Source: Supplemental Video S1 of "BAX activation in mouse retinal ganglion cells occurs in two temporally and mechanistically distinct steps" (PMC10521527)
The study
The authors express a GFP-tagged version of the pro-apoptotic protein BAX in retinal ganglion cells of adult mice by AAV2 gene transfer, injure the optic nerve by crushing it, and follow the protein in fixed retinas and in living retinal explants.

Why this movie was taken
It is part of the live ex vivo imaging used to measure the behaviour of GFP-BAX over time. A BALB/cByJ retina was removed 7 days after optic nerve crush, mounted with the ganglion cell layer facing the coverslip, and imaged by spinning disc confocal microscopy at 37 °C. Green is GFP-BAX, present only in transduced cells; DRAQ5 marks nuclei (shown in magenta) and also served as a control for tissue drift. Single panel. Z-stacks were collected every 5 min for up to 3 h; the exact time span of this 14-frame clip is not stated, and no clock or scale bar is visible in the frames supplied.

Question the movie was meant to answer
How is GFP-BAX distributed inside retinal ganglion cells after optic nerve crush, and does that distribution change during imaging?

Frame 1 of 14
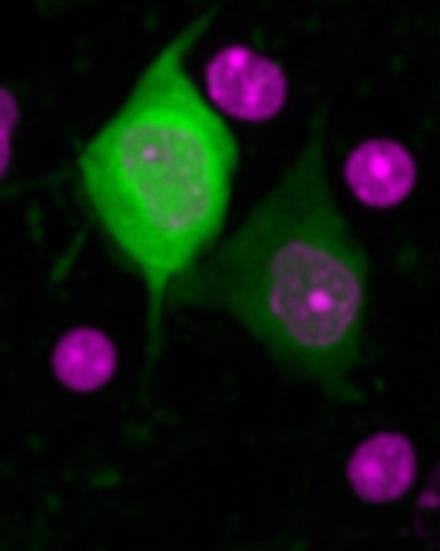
Retinal ganglion cells send their axons through the optic nerve, so crushing it injures the axon while the soma stays in the retina. The injury signal travels back and, as known from other work, raises BH3-only proteins that activate BAX. In healthy cells BAX is mostly a soluble monomer, cycling on and off mitochondria and held in check by BCL-2 relatives such as BCL-XL. Once activated it inserts into the outer mitochondrial membrane, oligomerises and permeabilises it, releasing cytochrome c and committing the cell to apoptosis. GFP-BAX would report that step by changing from diffuse signal to bright puncta; the movie tests whether and how this happens seven days after crush.

Here two transduced neurons still hold GFP-BAX in its diffuse, presumably inactive form: it fills the soma and tapering processes without distinct puncta, and some overlaps the nucleus. One cell carries far more than the other, probably from higher viral expression, yet neither has visibly clustered it. The brighter band around one nucleus could be BAX loosely associated with organelles or simply thicker cytoplasm. Both nuclei are large with fine, uncondensed chromatin, so neither looks apoptotic. The surrounding GFP-negative cells, with small round nuclei and prominent chromocentres, are probably mostly displaced amacrine cells.

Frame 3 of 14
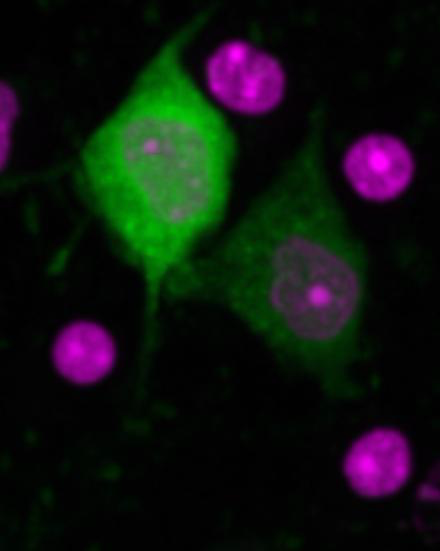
BAX appears to be leaving the cytosol and starting to gather on organelles, most likely mitochondria, in both ganglion cells. The fainter neuron shows it first: its smooth GFP-BAX turns faintly speckled by frame 2 and clearly granular by frame 3. The brighter neuron is still nearly smooth at frame 2, then becomes mottled, mainly in the cytoplasm away from the bright perinuclear band. Its lag may be real, or its large soluble pool may simply hide early clusters.

The brighter neuron's diffuse signal also dims by about 15%, including over the nucleus, as expected if soluble BAX is being drawn onto membranes. Bleaching is unlikely to be the main reason, because the fainter neuron's total signal holds. Noise is a less likely source of the grain, because the signal over the nucleus stays comparatively smooth.

This pattern fits early BAX recruitment, but without a mitochondrial marker or a readout of membrane permeability, it does not show that pores have formed. Both nuclei keep their shape and open chromatin, so any BAX activation precedes visible nuclear collapse. The fainter neuron's DRAQ5 signal has nevertheless dropped by about a sixth, while the brighter neuron's rises slightly, so its chromatin or dye access may already be changing.

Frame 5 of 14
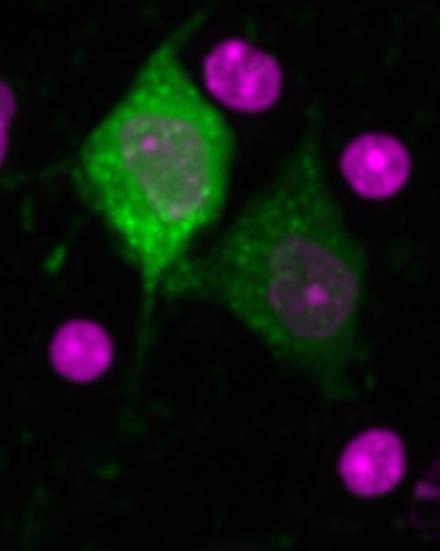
GFP-BAX is now condensing into discrete foci in both neurons, which strengthens the case for recruitment and oligomerisation on mitochondria. In the brighter neuron, the mottling sharpens into puncta by frame 4, most clearly at the pole away from the tapering apex and along one flank. By frame 5 the apical cytoplasm is studded too, while the band beside the nucleus stays smoother. A few foci lie over or at the edge of the nucleus, probably on mitochondria next to the envelope. The fainter neuron's grains also become separate spots, most of them on the side of its nucleus facing the brighter cell and toward its apical process.

The foci brighten as the signal between them fades. One short, thin process beside the brighter soma does the same: its swelling gains GFP-BAX while its shaft empties. Bleaching alone would not do this, so soluble BAX is probably feeding the clusters. In other systems, active BAX recruits further BAX, so small seeds grow quickly. Many scattered foci suggest activation across the cell, with local differences in timing.

The fainter neuron's nuclear DRAQ5 keeps falling, to about two thirds of its starting level, a change its neighbours do not share. Neither nucleus has collapsed, so clustering still precedes visible nuclear collapse.

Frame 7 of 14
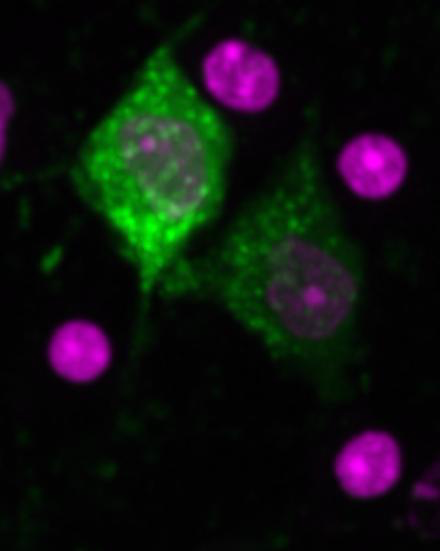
Both neurons keep moving BAX from the soluble pool into clusters, by growth of existing foci and by the appearance of new ones. In the brighter neuron, several foci along the flank and at the nuclear edge stay in place from frame to frame while gaining intensity. That suggests BAX is being added to fixed sites, probably on individual mitochondria, rather than clusters travelling and merging. The smoother cytoplasm beside the nucleus, which lagged earlier, now has its first foci, though some diffuse signal remains there. The pole opposite the apex is brightest and most crowded, perhaps because mitochondria are packed there.

More foci, some elongated, appear over the nucleus as its diffuse signal falls; these are probably mitochondria above or below it, although the flattened view cannot exclude nuclear BAX.

The fainter neuron's spots sharpen alongside, so a low GFP-BAX level does not prevent clustering. Its DRAQ5 loss is levelling off, having run alongside early clustering. Both nuclei remain large and uncondensed, and both somas keep their shape.

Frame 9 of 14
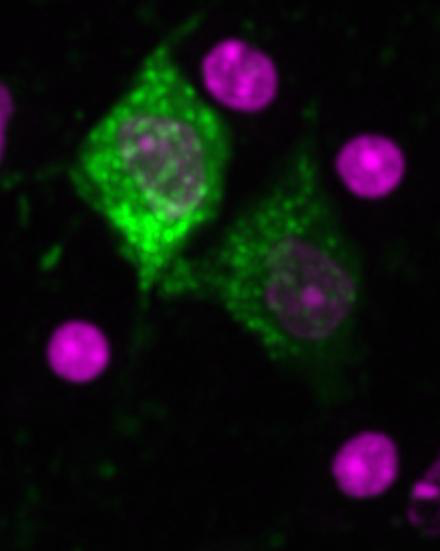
BAX redistribution is slowing in the brighter neuron: most sites that will carry a cluster seem to be occupied, and the remaining soluble protein is topping them up. The same foci can be followed through the interval, including the elongated one over the nucleus and those along the nuclear edge. They become a little sharper, with few clear newcomers and no obvious merging. This stability fits BAX held in membrane-bound assemblies on mitochondria that barely move. The crowded pole is now at the display limit, so further gain there would be hidden.

The thin process leaving that pole keeps fading without gaining bright puncta, as expected if soluble BAX drains into clusters. The cytoplasm beside the nucleus still keeps a diffuse background, so recruitment is incomplete. The fainter neuron is less advanced: its spots still gain roughly 15% while the signal between them and over its nucleus falls.

Both neurons' nuclei keep their shape and open chromatin. The movie cannot tell whether their mitochondria are already permeable; in staurosporine-treated cultured cells, cytochrome c escapes within minutes of the start of BAX recruitment (PMC5589231). A GFP-negative nucleus at the field's margin begins to brighten in DRAQ5, so an untransduced cell may be changing too, though only part of it is visible.

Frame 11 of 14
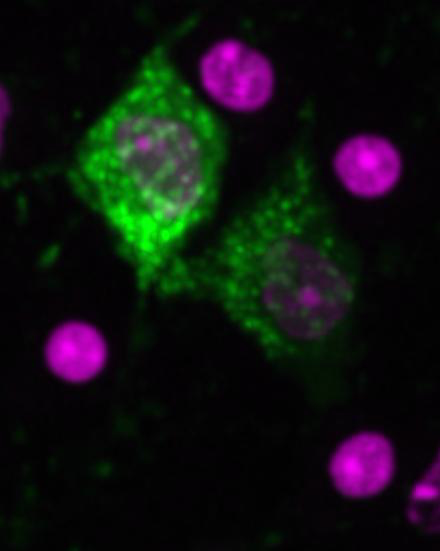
The brighter neuron has nearly reached a plateau, while the fainter one is still recruiting BAX. In the brighter neuron, the elongated focus over the nucleus, the spots along the nuclear edge and the crowded pole all keep their positions relative to the nucleus, with no clear newcomers, mergers or dispersal in the soma. In the fainter neuron the spots stay in place but gain almost another 10%, as the diffuse signal between them falls. Its smaller pool is therefore still draining into clusters.

Persistence in the somas argues against BAX clusters forming only briefly, although steady exchange of molecules within each focus would look the same. The swelling in the short process beside the brighter soma behaves differently: it is now dimming after its earlier gain, so clusters outside the soma may be less stable, or that neurite may be changing shape. The smoother cytoplasm flanking the brighter nucleus remains diffuse, so some BAX is still unrecruited, perhaps because few mitochondria lie there or because binding sites are limiting.

Neither neuron's nucleus condenses, so even extensive clustering has not yet been followed by visible nuclear collapse.

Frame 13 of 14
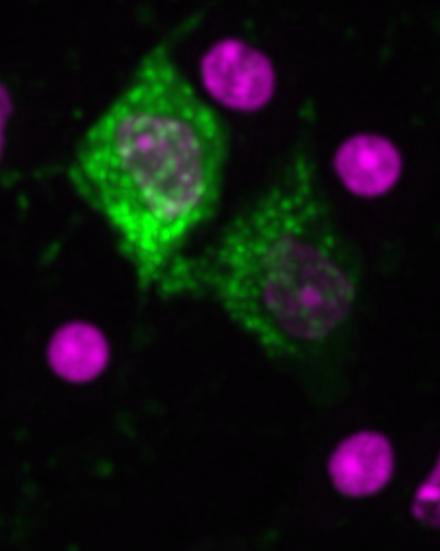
The brighter neuron holds its plateau, and the fainter one still adds a little BAX to its clusters. In the brighter cell, the elongated focus over the nucleus and the crowded pole are essentially unchanged, with no clear new foci, mergers or dispersal in the soma. Some BAX still looks diffuse in the smooth cytoplasm beside its nucleus, so recruitment there has stalled short of completion, perhaps where mitochondria are sparse. The fainter cell's foci brighten by several per cent more as its diffuse signal falls, leaving a smooth remnant in the dim basal extension. The swelling in the short process beside the brighter soma keeps losing GFP-BAX, the one clear loss from a cluster.

The two cells began clustering BAX at nearly the same time despite very different GFP-BAX levels and an injury seven days old. A shared trigger is possible, such as stress from explanting or illumination acting on crush-primed neurons; without uncrushed controls, this movie cannot separate that from the crush itself.

Neither neuron's nucleus has condensed, and both somas remain intact, so any later apoptotic steps are not yet visible.

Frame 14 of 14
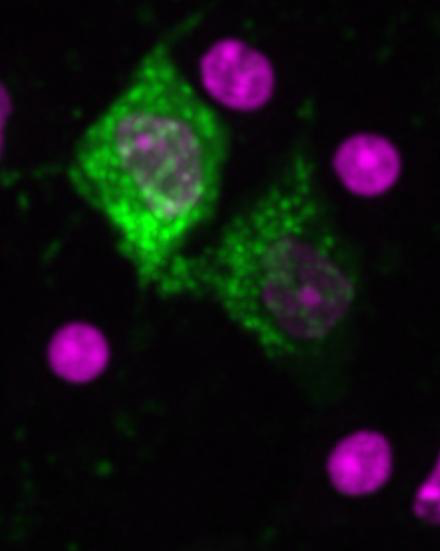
Neither soma visibly changes over this last interval. GFP-BAX stays in its established clusters and the neighbouring nuclei barely drift, so the foci are not travelling within the cells. The swelling in the short process beside the brighter soma dims further, so retention in the somas does not extend to every focus. The clip therefore ends with most BAX clusters intact, probably on mitochondria, after a quick early shift from diffuse to punctate, a long plateau in the brighter neuron and a slower approach to one in the fainter.

The fainter neuron's protein is strongly polarised: most foci crowd the side of its nucleus facing the brighter cell and the apical process, while the opposite side has only a few and the dim basal extension stays nearly smooth. Mitochondria probably concentrate on the crowded side, leaving residual soluble BAX elsewhere.

Both neurons' nuclei are still large and uncondensed. Clustering alone does not settle their fate: in detached epithelial cells BAX gathers on mitochondria within 15 minutes, and this can be undone before permeabilisation if the cells reattach (PMC3594749). Here neither permeabilisation nor death is shown, and the crush cannot be separated from explant stress.

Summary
BAX is a death effector that healthy cells keep mostly soluble. When activated, it inserts into the outer mitochondrial membrane and oligomerises, and in other systems this permeabilises mitochondria and commits the cell to apoptosis; accumulation before permeabilisation can be reversed (PMC3594749). Here two ganglion cells, seven days after crush, start with smooth GFP-BAX throughout soma and processes (frame 1). The protein turns granular by frame 3, first in the fainter cell, and condenses into discrete foci in both by frame 5. The foci brighten in place through frame 9 as the signal between them fades, so soluble BAX is probably feeding fixed sites. The brighter neuron then holds a plateau with some diffuse BAX left, while the fainter one keeps filling its foci, ever more slowly, to the end. If every 5-min stack was kept, clustering took about 20 min, growth in the brighter neuron another 20–25, and its plateau the rest of 65 min; no clock confirms this. Neither soma nor nucleus visibly collapses, so later apoptotic steps, if they follow, lie beyond the clip.

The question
The movie answers this partly. It clearly shows that GFP-BAX distribution changes in these two cells: diffuse in frame 1, punctate by frame 5, sharper by frame 9, then nearly unchanged in the brighter cell and slowly strengthening in the fainter. Neighbouring nuclei share only a slight drift, so tissue movement does not explain the change. Bleaching would not brighten foci, and the fainter cell's total signal shows no net fall. Soma foci persist, but a swelling in a thin process gains BAX until about frame 8 and then loses it. The foci are probably on mitochondria, but no mitochondrial marker proves it, and nothing reports permeabilisation. In the paper's Video S2, another ganglion cell clusters BAX and returns to diffuse within the clip, so clustering here does not prove commitment. Two neurons in one retina cannot show how common this is or establish a general rate. Without uncrushed explants, the movie cannot separate the crush from explant or imaging stress.

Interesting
1. The two neurons start clustering BAX almost together despite very different GFP-BAX levels and a week-old injury; the cell in Video S2 also starts within its first few frames. A shared late trigger, such as explanting or illumination, is possible, as are chance and choice of clips. The timing is clear; the cause is a guess. Test with uncrushed explants, varied light dose and many cells.

2. The fainter neuron's foci crowd one side of its nucleus and the apical process. Mean signal in the cytoplasm there rises by about 40% over the clip, while on the opposite side, with only a few foci, it falls by over a quarter. Mitochondria may be polarised, or activation local. The asymmetry is fairly certain. Test by imaging a mitochondrial marker with GFP-BAX.

3. The fainter neuron's DRAQ5 signal falls by about 45%, mostly by frame 6 as BAX clusters, while the brighter neuron's rises and the fully visible GFP-negative nuclei hold or rise. Its chromatin texture stays sharp, so a focus shift is unlikely, and the far brighter GFP-BAX cell gains DRAQ5 as its GFP fades, so GFP bleed-through is unlikely too. The drop is clear; whether it is chromatin change or dye loss is a guess. Test by measuring DRAQ5 alone through full z-stacks, then staining the same cells for histone acetylation.

